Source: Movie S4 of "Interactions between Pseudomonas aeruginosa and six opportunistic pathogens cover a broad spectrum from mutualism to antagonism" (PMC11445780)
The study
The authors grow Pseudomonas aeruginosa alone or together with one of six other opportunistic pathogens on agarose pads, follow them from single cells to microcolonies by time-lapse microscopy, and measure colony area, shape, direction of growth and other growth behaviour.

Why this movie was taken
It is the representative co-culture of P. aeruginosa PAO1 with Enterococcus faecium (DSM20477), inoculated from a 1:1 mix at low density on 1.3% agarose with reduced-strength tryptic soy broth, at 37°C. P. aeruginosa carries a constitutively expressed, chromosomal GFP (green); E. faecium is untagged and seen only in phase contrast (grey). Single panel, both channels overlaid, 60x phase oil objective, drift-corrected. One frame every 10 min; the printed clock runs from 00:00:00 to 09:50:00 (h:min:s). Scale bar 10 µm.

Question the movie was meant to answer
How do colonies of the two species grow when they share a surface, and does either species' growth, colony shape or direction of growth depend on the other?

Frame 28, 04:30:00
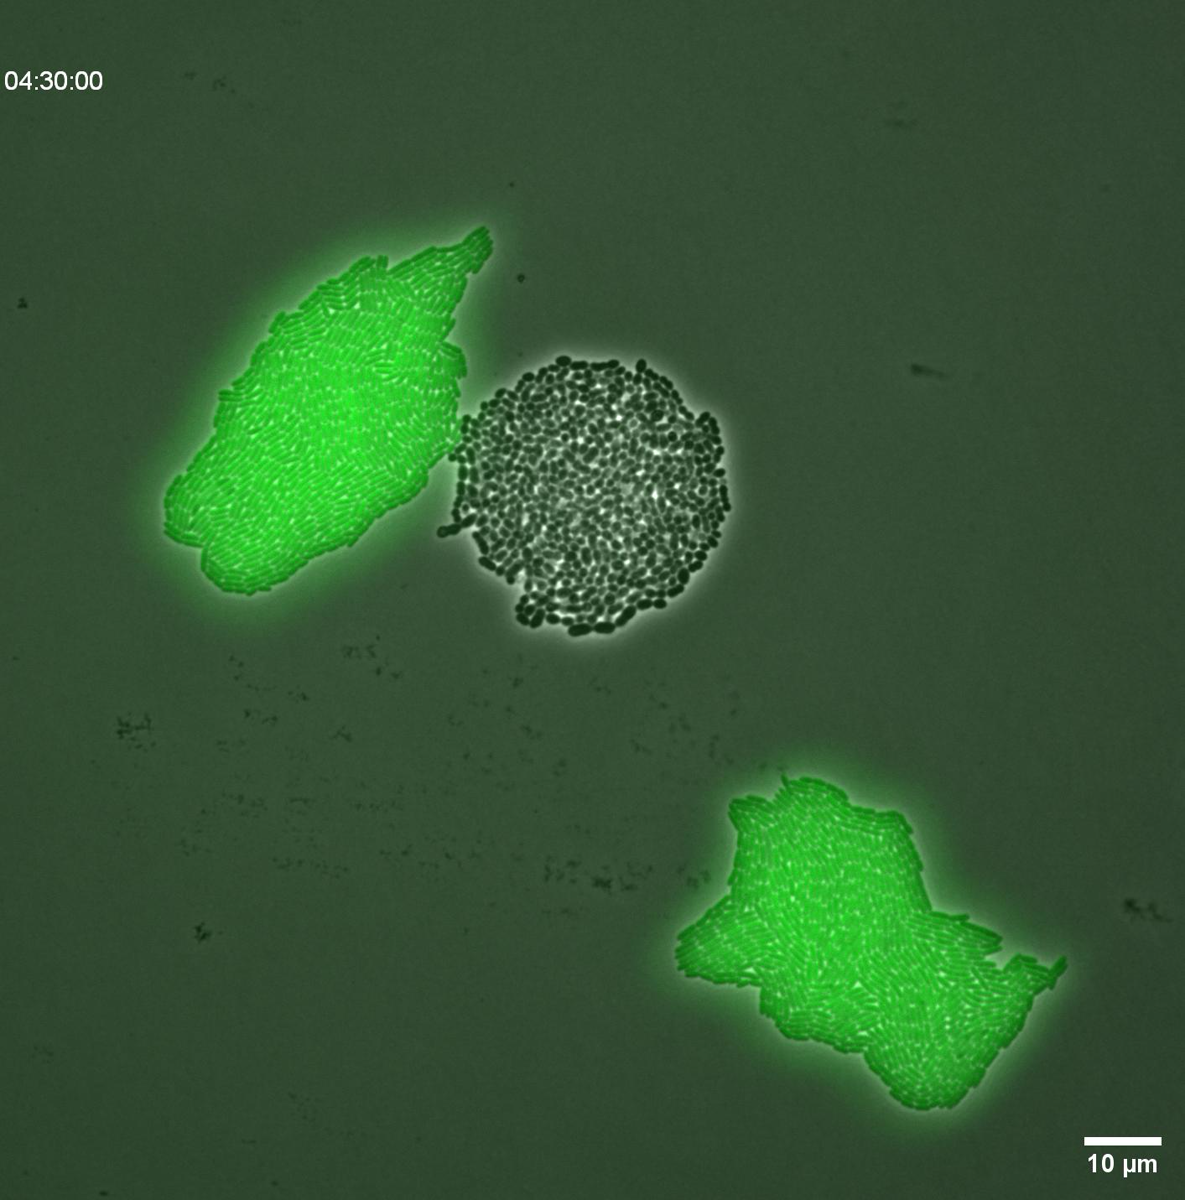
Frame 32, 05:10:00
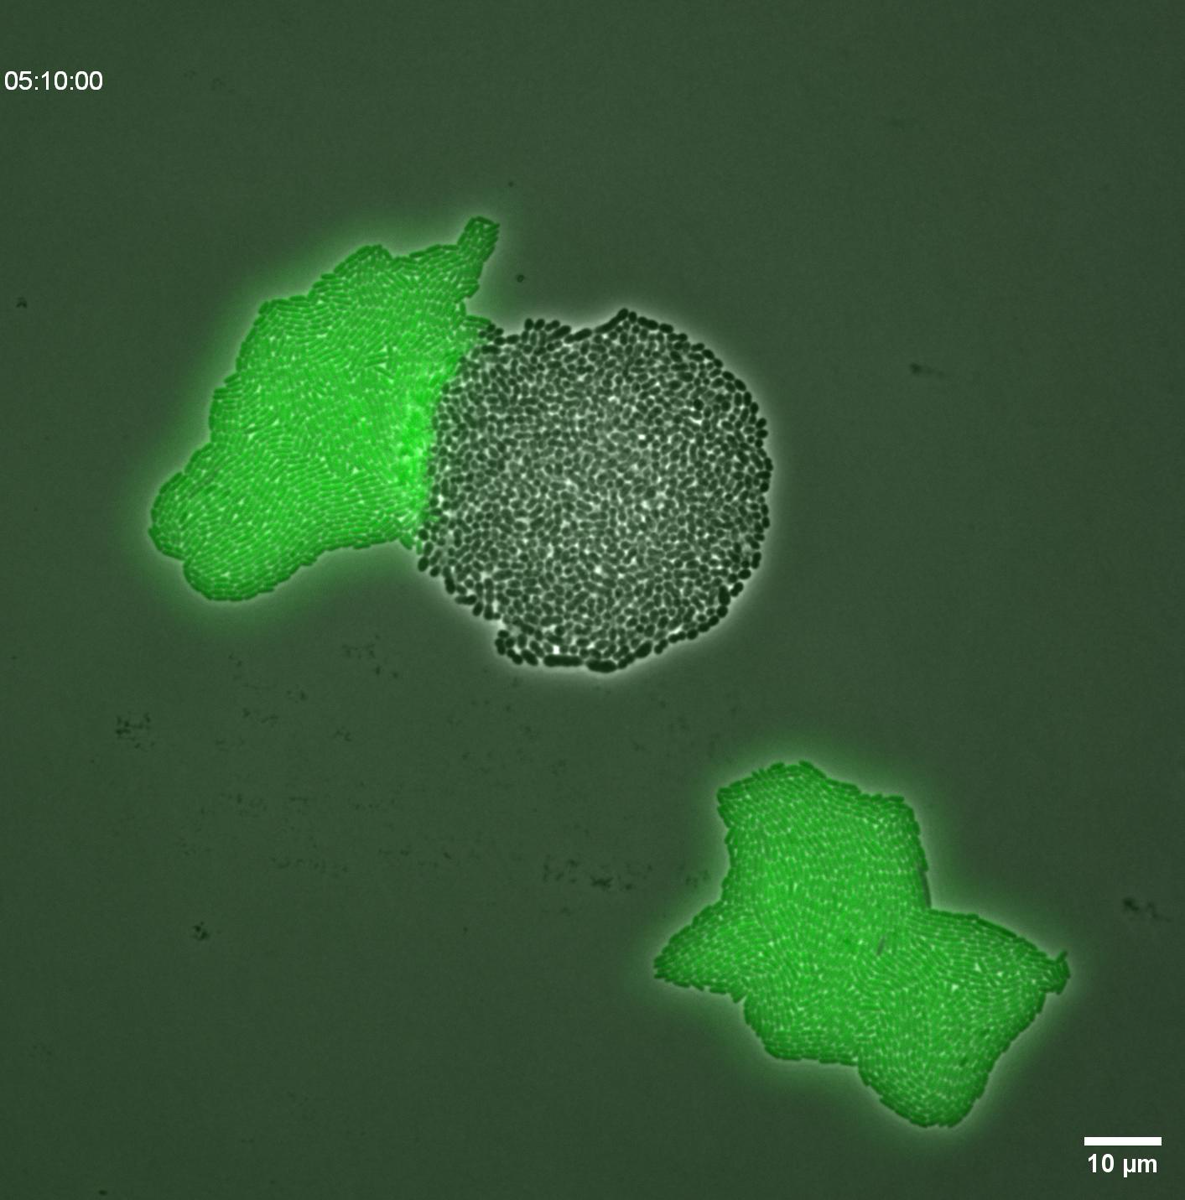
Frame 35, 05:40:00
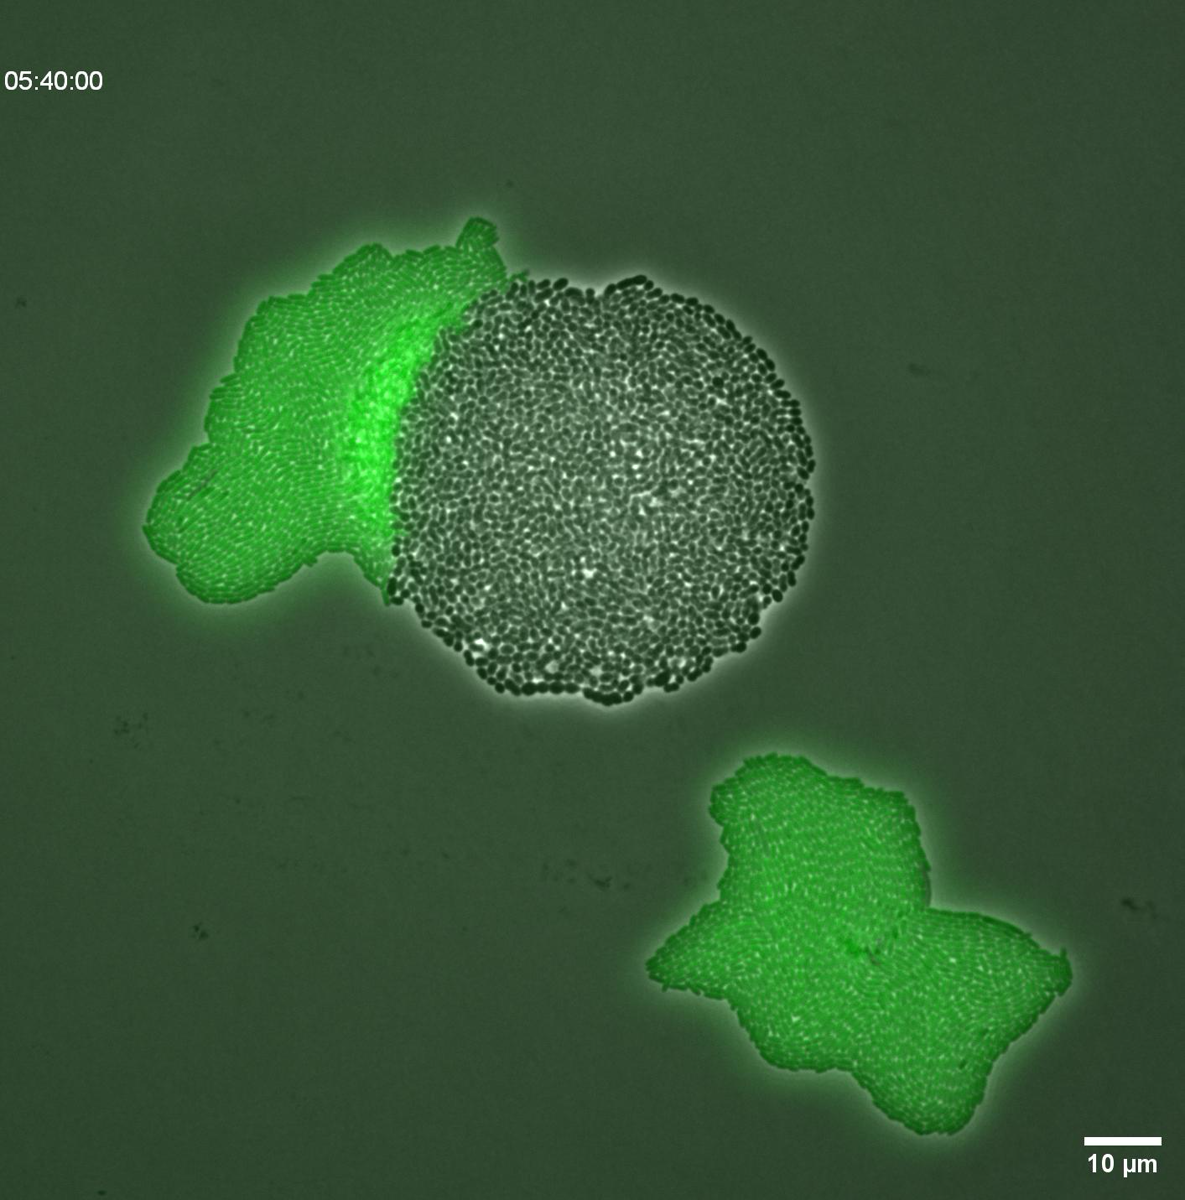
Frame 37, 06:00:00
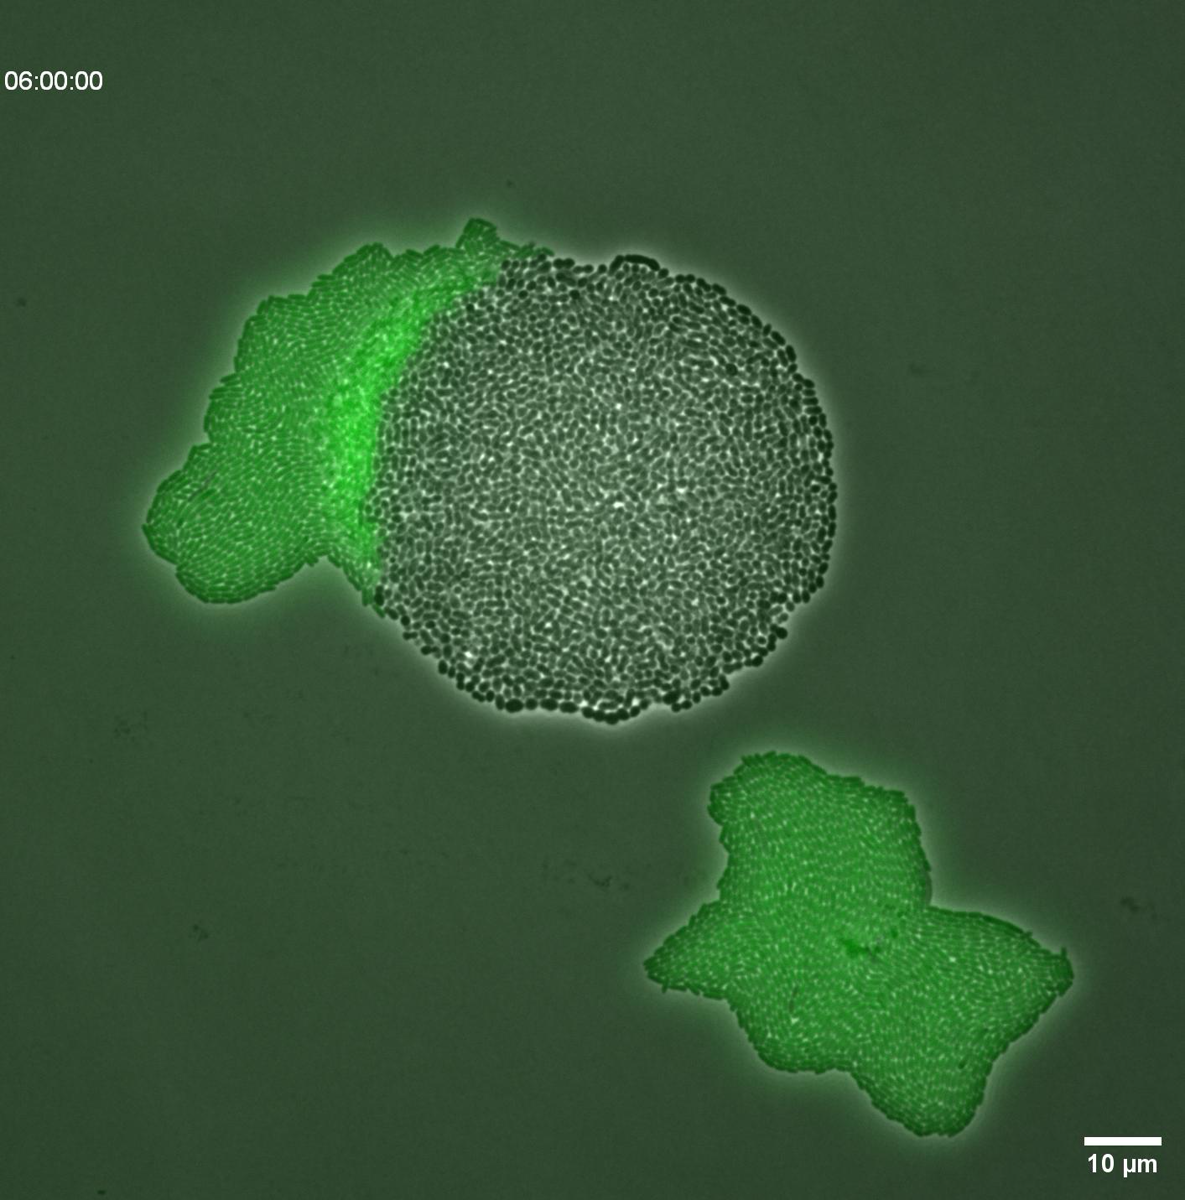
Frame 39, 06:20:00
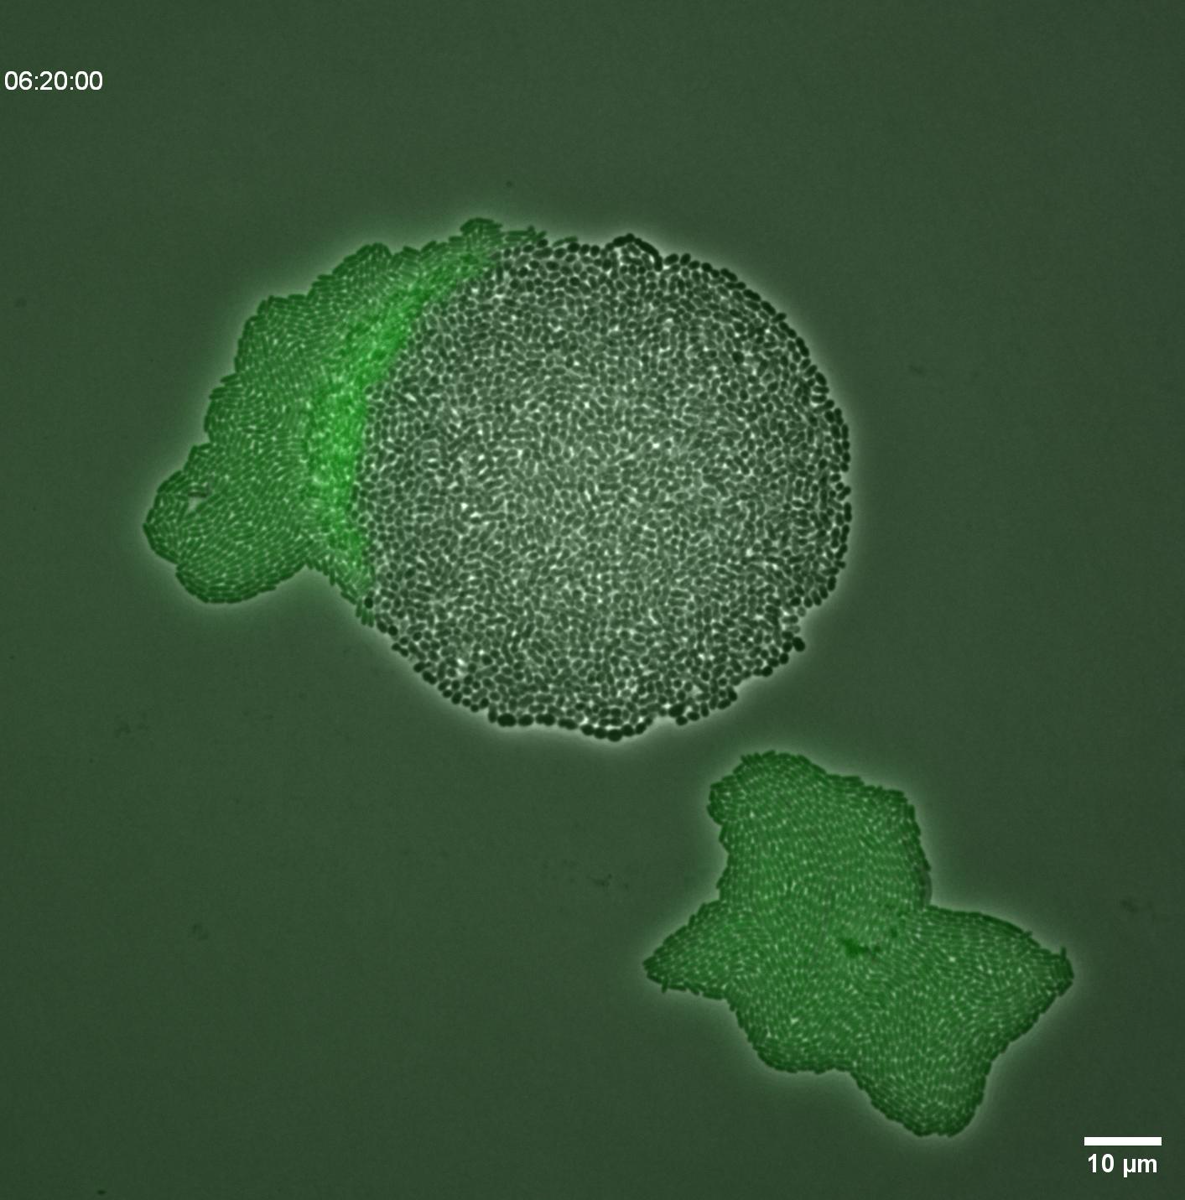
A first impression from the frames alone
The rod sheet yields in a narrow bright GFP crescent that moves back with the E. faecium front, while the opposite margin stays still. Seen: E. faecium touches by about 04:30 and at first advances less at the contact (3 to 4 µm) than on its free sides (5 to 6 µm). A GFP-bright, disordered band appears from about 05:00. Once it has thickened to about 7 µm, the border moves almost as fast as the free edge. The band keeps a similar width as it retreats, the flat sheet behind it thins, and the far margin barely moves. The colony loses about 30% of its peak footprint without obvious lysis. Known: colliding E. coli colonies form a second layer where they meet. Inference: the sheet resists until a threshold, then fails locally by tipping or stacking, so little force crosses the colony. Growing cocci thus seem able to convert an arrested rod monolayer into a thicker layer. One species sliding over or under the other remains possible. The disorder stays for about two hours after pushing stops, so the change looks plastic.

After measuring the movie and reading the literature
Growing cocci pile up neighbouring rods at the border
In one colony pressed by Enterococcus faecium and one pressed by Staphylococcus aureus, rod-shaped Pseudomonas brightened in a narrow band at the border, apparently because the rods piled up; in the E. faecium case the band moved back with the border while the sheet behind it barely moved.

No z-stack exists, so the number of cell layers, the force and the plasticity of the change are untested. What follows rests on one E. faecium-pushed colony, with one comparison in S. aureus.

Until contact, the two P. aeruginosa colonies match in area within 2%. E. faecium then presses on only one, which leaves the other as a control. From frame 32 a bright band grows along the contact. It reaches about 1.8 times the sheet by frame 38 and stays there. The rods in the same strip lose their neat flat pattern. The sister colony does not change. The border retreats about 13 um with a band near 6 um wide, while the far margin moves about 1 um. The front first runs at about half the speed of its free sides, then almost equals them.

With one border metric, the rise is present in 2 of 2 contacts with pushing cocci (E. faecium, S. aureus) and absent in 2 of 2 with slow neighbours (A. baumannii, B. cenocepacia). E. coli could be read only briefly, and the one readable K. pneumoniae component did not rise. The claim is therefore limited to these two coccus contacts.

The likeliest cause is that rods are forced out of plane into a ridge about two cells deep. Several results limit this. The footprint loss is 10-15% from peak, not 30%. Relative GFP drops to 0.87 before partly recovering, from 1.04 at the start, and radial mass falls 18%, so rods are conserved only roughly. The rods were still growing at onset, GFP fades everywhere later, and my motion tracking had a drift error. A yield threshold is not shown.

The paper reports pushing and loss of roundness. Its figures cover the rods with flat colour, and its double-layer count leaves out E. faecium. P. aeruginosa area fitness with E. faecium is higher in co-culture, so a footprint caveat applies to a pushed colony and does not overturn the paper's result.

Contact-triggered second layers are known from colliding E. coli colonies. What is left as new is the two-species case and a band that travels with the border. A confocal stack with both species labelled would decide it.

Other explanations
1. E. faecium sliding over or under flat rods: about 8%. Against: sharp GFP border, no coccus outlines seen in the band, and one flat layer would not brighten 1.8-fold. Overlap by a few cells cannot be excluded without a z-stack.

2. Brighter cells at the contact in a single layer (pH, oxygen, GFP per cell): about 9%. Against: phase texture changes with the brightness, and 2 of 2 non-pushing borders do not brighten. For: GFP fades globally, so signal is not a fixed measure of cell number. Not excluded for chemistry special to cocci.

3. Denser packing in one layer: about 3%. The sheet was already close packed (inference).

4. Lysis: about 2% as main cause. No ghosts seen, but 7-16% of relative GFP is unaccounted for at frames 37-40.

5. Spontaneous double layer: about 3%. In the B. cenocepacia movie these lie at colony centres, not along the border.

6. Drift, focus, saturation: rejected (sister colony).

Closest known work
PMC4208374 (Grant et al. 2014; passages opened): E. coli monolayers under agarose form a second layer by mechanical force, confirmed by confocal stacks; in colliding colonies it often starts at the contact point. Same: contact-triggered second layer under a pad. Left as new: two species, with a band at a coccus-rod border that travels at near constant width (1 colony).

PMC11445780 (source; passages and Figures 2-7 opened): pushing, roundness, central double layers.

PMC8426923 and PMC11389416 (P. aeruginosa with S. aureus), PMC11754464 (Myxococcus layers), PMC5856753 (rod adhesion and colony shape): search abstracts only, not opened; whether they show such a band is unknown.

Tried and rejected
- A 30% loss from peak footprint was not reproduced.
- Late masks (after about frame 42) leak or merge colonies; those areas and totals were dropped. The looser mask gains halo from frame 41.
- PIV absolute speeds in frames 35-40 rejected for drift error.
- Peak/sheet values where the window ran past the margin discarded.
- The K. pneumoniae crop in a check missed the contact; recropped in a check.
- In a check some listed components are colonies that do not visibly touch a partner (their own halo was taken for one), such as the far colony of the main movie; they were not counted as contacts.
- The p98/p25 ratio is not specific to borders: it also rose in A. baumannii (1.34 to 1.63), where the border metric did not. The border metric was therefore used for the count.
- A general claim about all fast growers was dropped.

